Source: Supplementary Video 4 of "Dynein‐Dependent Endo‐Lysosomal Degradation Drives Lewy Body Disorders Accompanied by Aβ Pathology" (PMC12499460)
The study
The authors co-culture mouse primary hippocampal neurons, in the bottom of a dish, beneath adult hippocampal brain slices on a membrane insert. Slices come from 9-month-old wild-type mice or 5xFAD mice, an Alzheimer's disease model with Aβ plaques. They ask how this environment affects the handling of α-synuclein fibrils and of organelles in the neurons.

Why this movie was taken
It is part of the live imaging of organelle transport. The neurons were transfected with LAMP1-GFP (green), which marks lysosomes and late endosomal membranes, and co-cultured with 5xFAD slices; a companion movie shows the wild-type slice condition. Single panel, green channel only; no cell outline or structure is labelled. A clock at top left runs from 00:00 to 00:29 over 30 frames, about one clock unit per frame; it is probably minutes:seconds, but the unit is not stated. No scale bar is visible. Whether fibrils were added in this recording is not stated.

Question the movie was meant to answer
How do LAMP1-GFP-labelled structures look and behave over time in neurons co-cultured with 5xFAD slices?

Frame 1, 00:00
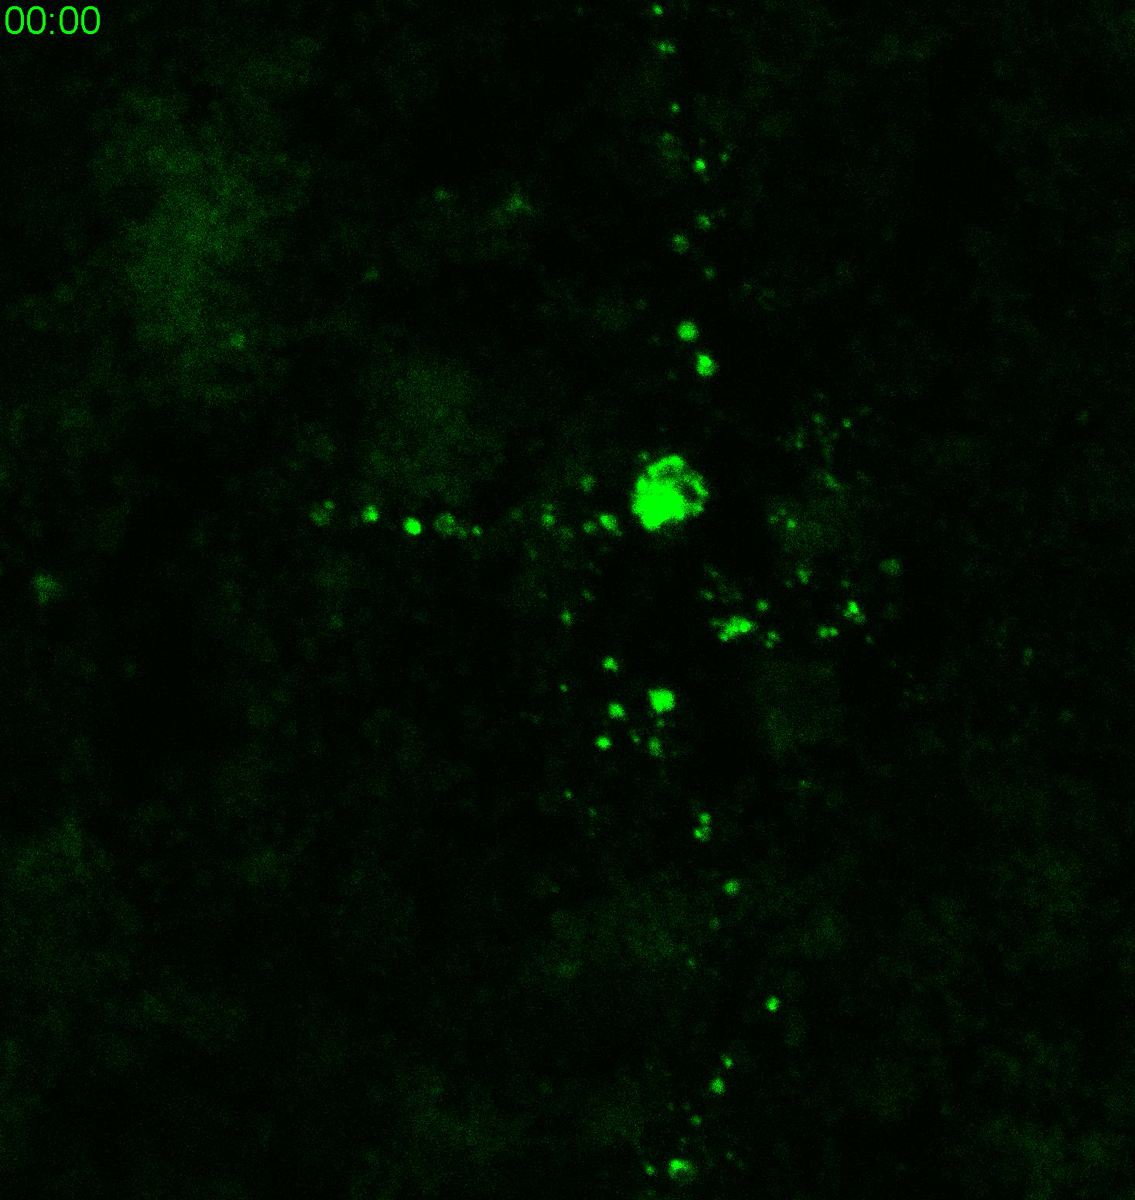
A neuron expressing LAMP1-GFP is reporting where its lysosomes and late endosomes sit, because LAMP1 spans their limiting membrane. In neurons generally, bulk degradation happens mostly in the soma and proximal dendrites. Dynein alone carries axonal cargo back over long distances, whereas in dendrites, where microtubule polarity is mixed, it supports late endosome traffic both ways (PMC10035078). The recording asks whether that traffic keeps working beneath a 5xFAD slice, which could release Aβ, inflammatory signals or other factors.

At this starting point, the LAMP1 compartment is very uneven. Small puncta lie in single file along at least three paths, probably neurites, which converge on a central region with scattered puncta that is probably the soma. Between the puncta I see little or no LAMP1 haze. In the companion neuron under a wild-type slice, LAMP1 signal traces the soma and main neurites as continuous processes. This cell may express less LAMP1-GFP, or its neurites may be beaded or broken up.

Near the convergence, one LAMP1 mass is about seven times as wide as a typical punctum. Its solid part is saturated, but LAMP1 membrane on the other side curves around dark spaces. That fits swollen endolysosomes with LAMP1-free lumens, or many lysosomes packed together, perhaps in a shrunken soma. Impaired degradation or fusion could produce this, but so could perinuclear clustering or LAMP1 overexpression. A single frame cannot show which organelles are moving, nor whether the slice made the mass.

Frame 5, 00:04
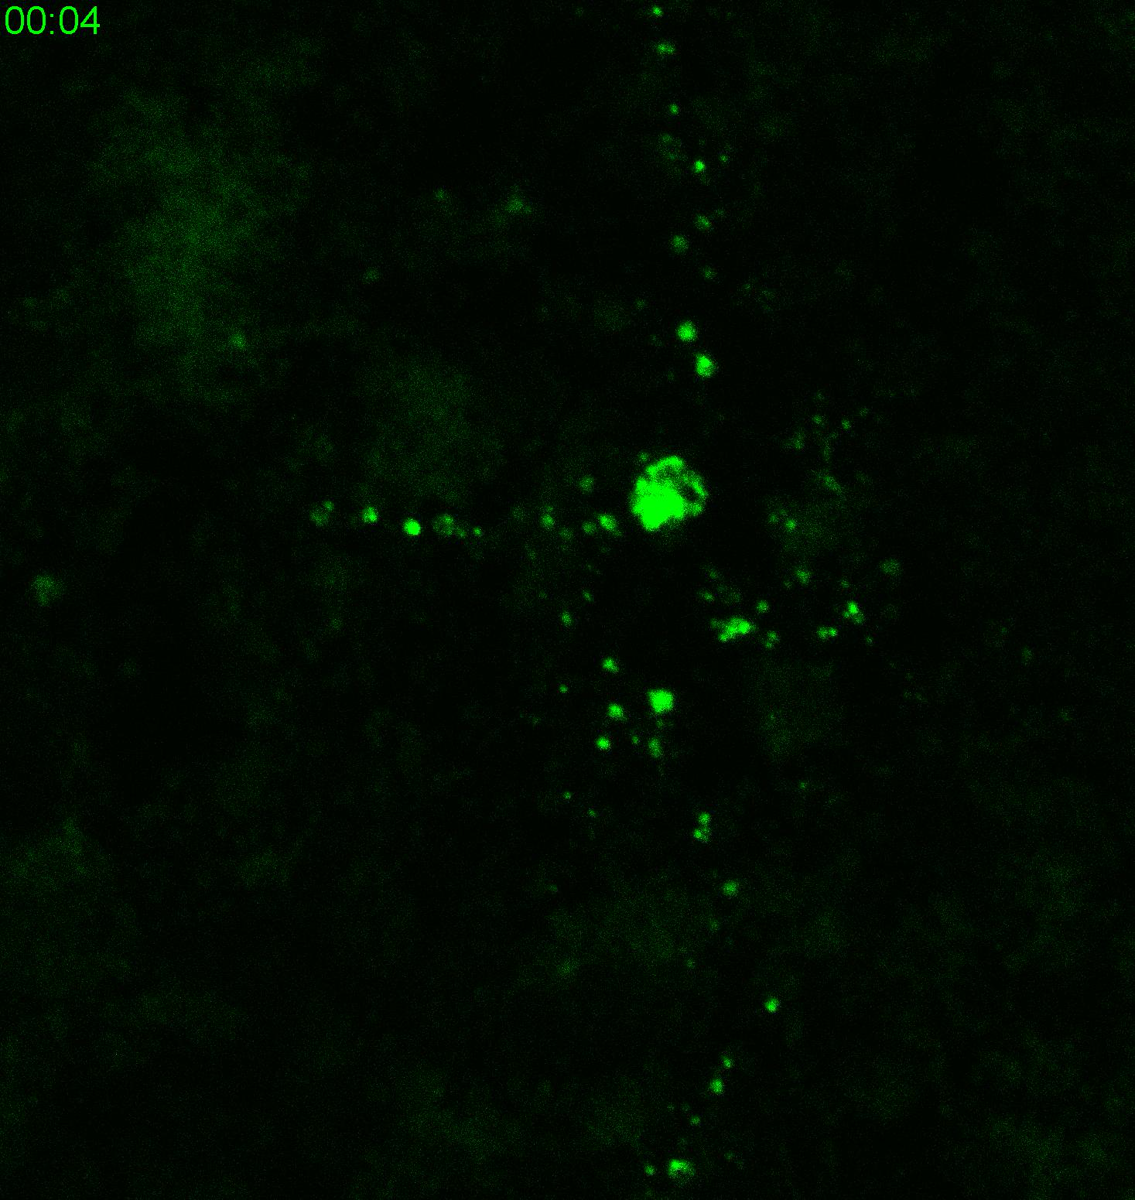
Nearly all of the neuron's LAMP1 organelles are staying where they are. Puncta along the neurites keep their order and spacing in every frame, and the clusters around the probable soma keep their arrangement, so I see no clear run toward or away from the cell body.

Over the same four clock units, the companion neuron under a wild-type slice visibly reshuffles part of its LAMP1 population: about one punctum in six lies more than half an organelle width from any earlier neighbour's place, against about one in thirty here. The recording can therefore reveal lysosome movement at this pace, and these organelles are probably paused, tethered, held by opposing motors, or without motor drive. Four clock units of rest alone is not evidence of damage, since many lysosomes in healthy dendrites and somata also rest.

The large mass also persists, with its membrane still curving around dark spaces whose size and outline have not changed. That fits a stable swollen or clustered compartment, and no organelle is seen fusing with it or leaving it.

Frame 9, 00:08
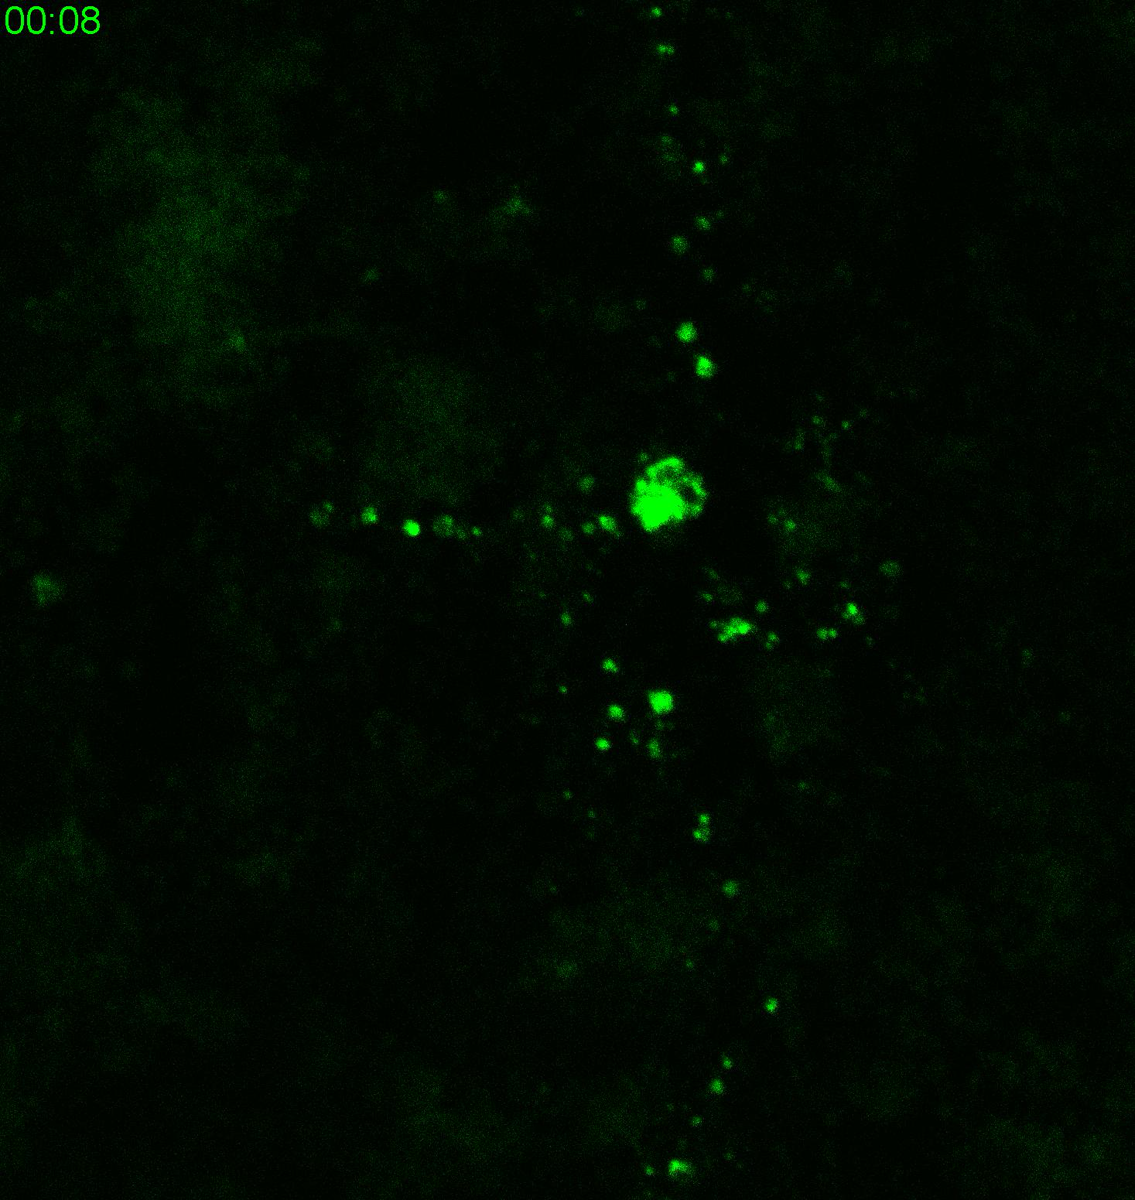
The LAMP1 compartment is still at rest: organelles in the neurites and around the probable soma keep their places and neighbours, with no sustained run, fusion or fission that I can follow. Dim puncta flicker, but none clearly leaves or arrives. Eight clock units of stillness make a brief shared pause less likely and long-lived docking more likely, perhaps by tethering to actin or ER or by balanced dynein and kinesin. If the clock reads minutes, the arrest would be far more striking, although fast carriers could then cross between frames unseen.

The large mass has not remodelled. The dark space near its edge keeps its width, and the lobes around it keep their arrangement. The lobed outline fits packed endolysosomes at least as well as one swollen vacuole. Nothing in this recording alone shows whether the 5xFAD slice causes the immobility.

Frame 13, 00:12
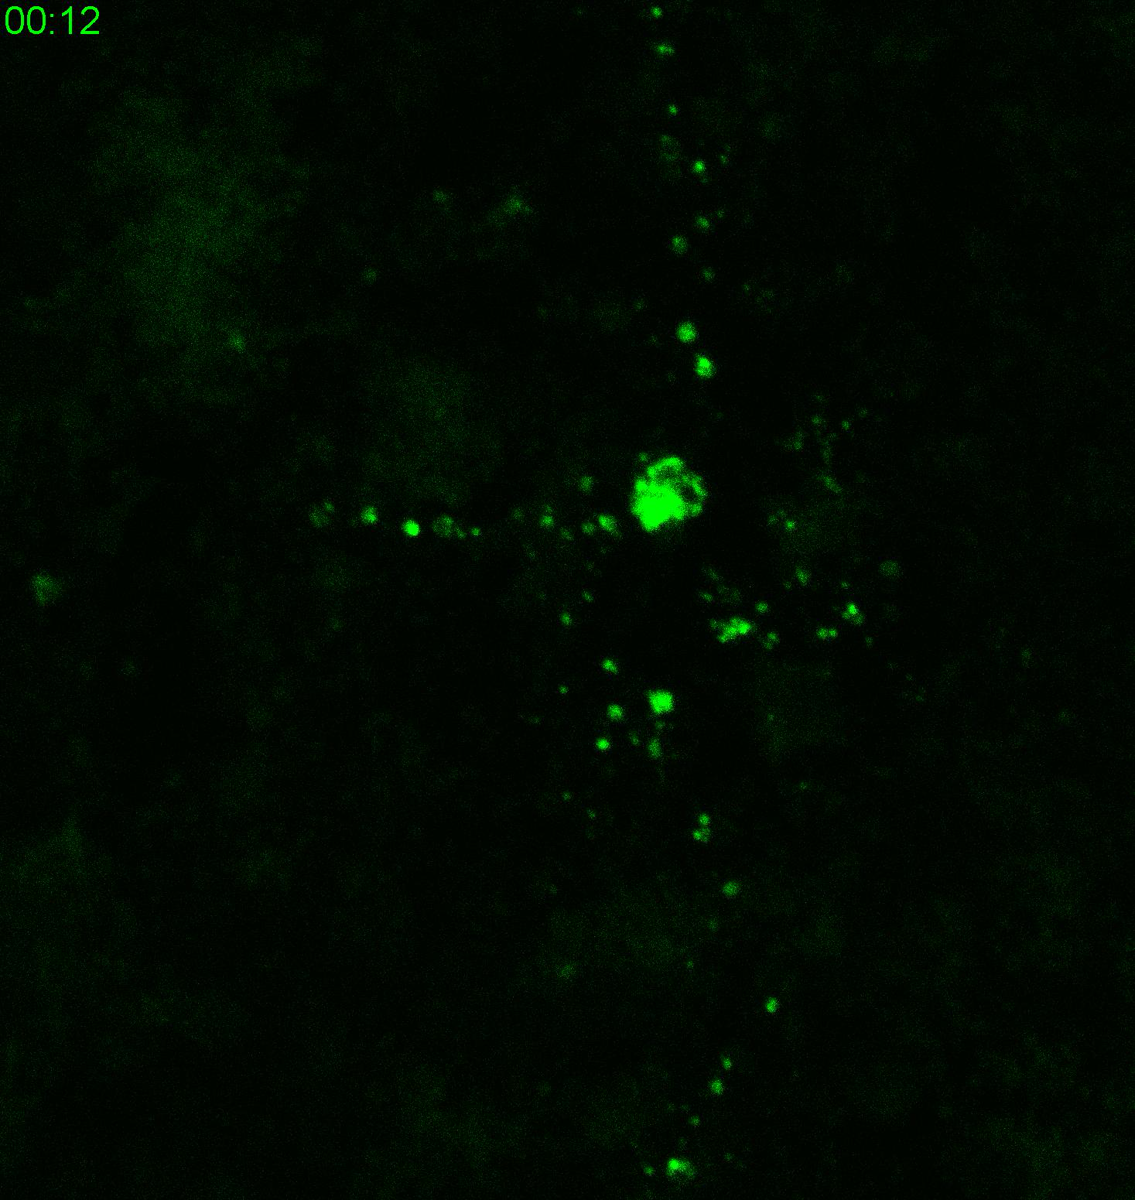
The neuron's lysosomes and late endosomes remain parked: along each neurite and around the probable soma, the same organelles keep their order and spacing, and none makes a run, fuses or divides. Once the small drift of the whole field is allowed for, they do not wander either: their positions differ no more over eight clock units than over one. Organelles on loose tethers would be expected to jiggle, so firm anchoring, a stiff or crowded cytoplasm, or a loss of motor activity fits better than a pause that would soon end.

The large LAMP1 mass keeps its lobes, and its dark spaces neither swell nor collapse. Its compartments look stable on this timescale.

In the side neurite, broad, dim, patchy organelles sit beside compact, bright ones and stay distinct. They may be enlarged endolysosomes with LAMP1 uneven around the rim, or small organelles clustered together, though defocus or differing LAMP1-GFP content could also explain them. LAMP1 alone does not report whether any of them are acidic or degrading cargo.

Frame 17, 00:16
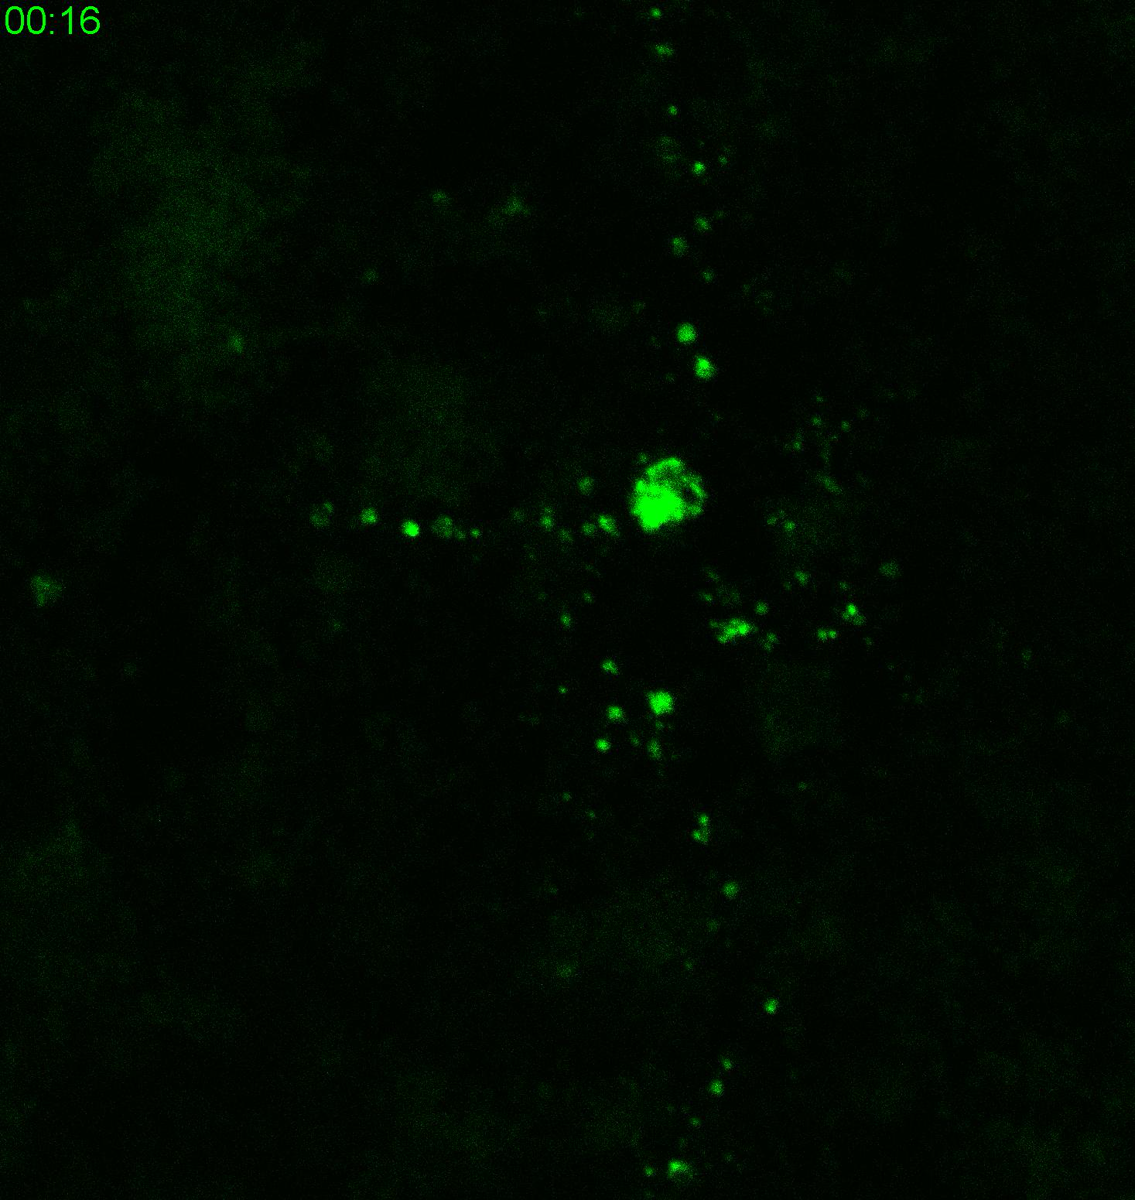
The neuron's LAMP1 organelles show no visible net transport over this interval either: the files along the neurites and the clusters around the probable soma keep the same members, in the same order. Stillness shared by all these regions raises a possibility beyond local tethering, a cell-wide loss of motor drive, for example through low ATP or damaged microtubules, or a neuron that is degenerating. The lack of LAMP1 signal linking the puncta would fit broken neurites, but does not prove them. LAMP1-GFP reports neither energy state nor tracks. At the same clock times the companion neuron under a wild-type slice still has travelling organelles among resting ones, so the difference lies in these cells and not simply in how briefly they were watched.

The small organelles beside the large LAMP1 mass remain separate from it, so close proximity has not led to visible fusion. Brief kiss-and-run contacts, which exchange contents without merging membranes, would go unseen. The membrane bordering the mass's dark spaces is unchanged, with no tubulation that would suggest lysosome reformation.

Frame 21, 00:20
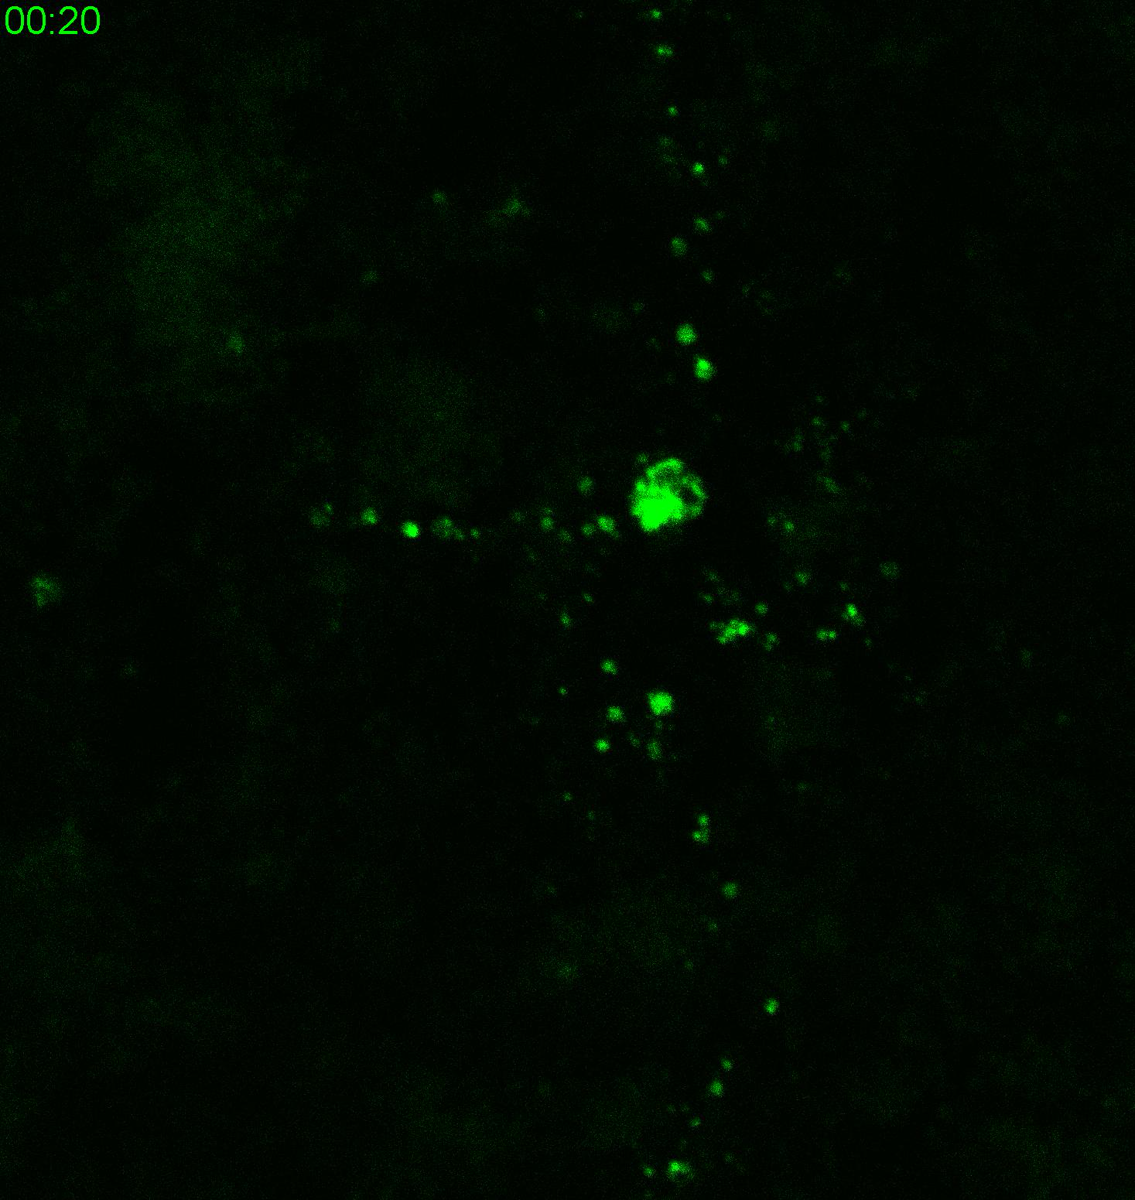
The neuron's lysosomes and late endosomes are still not being transported. Organelles in each neurite and around the probable soma keep their order and spacing through another four clock units, without a visible run, fusion or fission.

The large LAMP1 mass looks more open only because its signal has been fading. Both dark pockets, one beneath its curved outer membrane and one on its flank, were already there at 00:00, and the flank pocket has kept its width. The saturated part has been shrinking steadily since the first frame while the outer boundary hardly moves. Photobleaching explains this, since organelles all over the neuron have dimmed too, by roughly a fifth to a quarter. So neither vacuole growth nor a rearrangement of internal membranes is needed. Two pockets separated by LAMP1 membrane favour several packed endolysosomes, or a subdivided compartment, over a single vacuole.

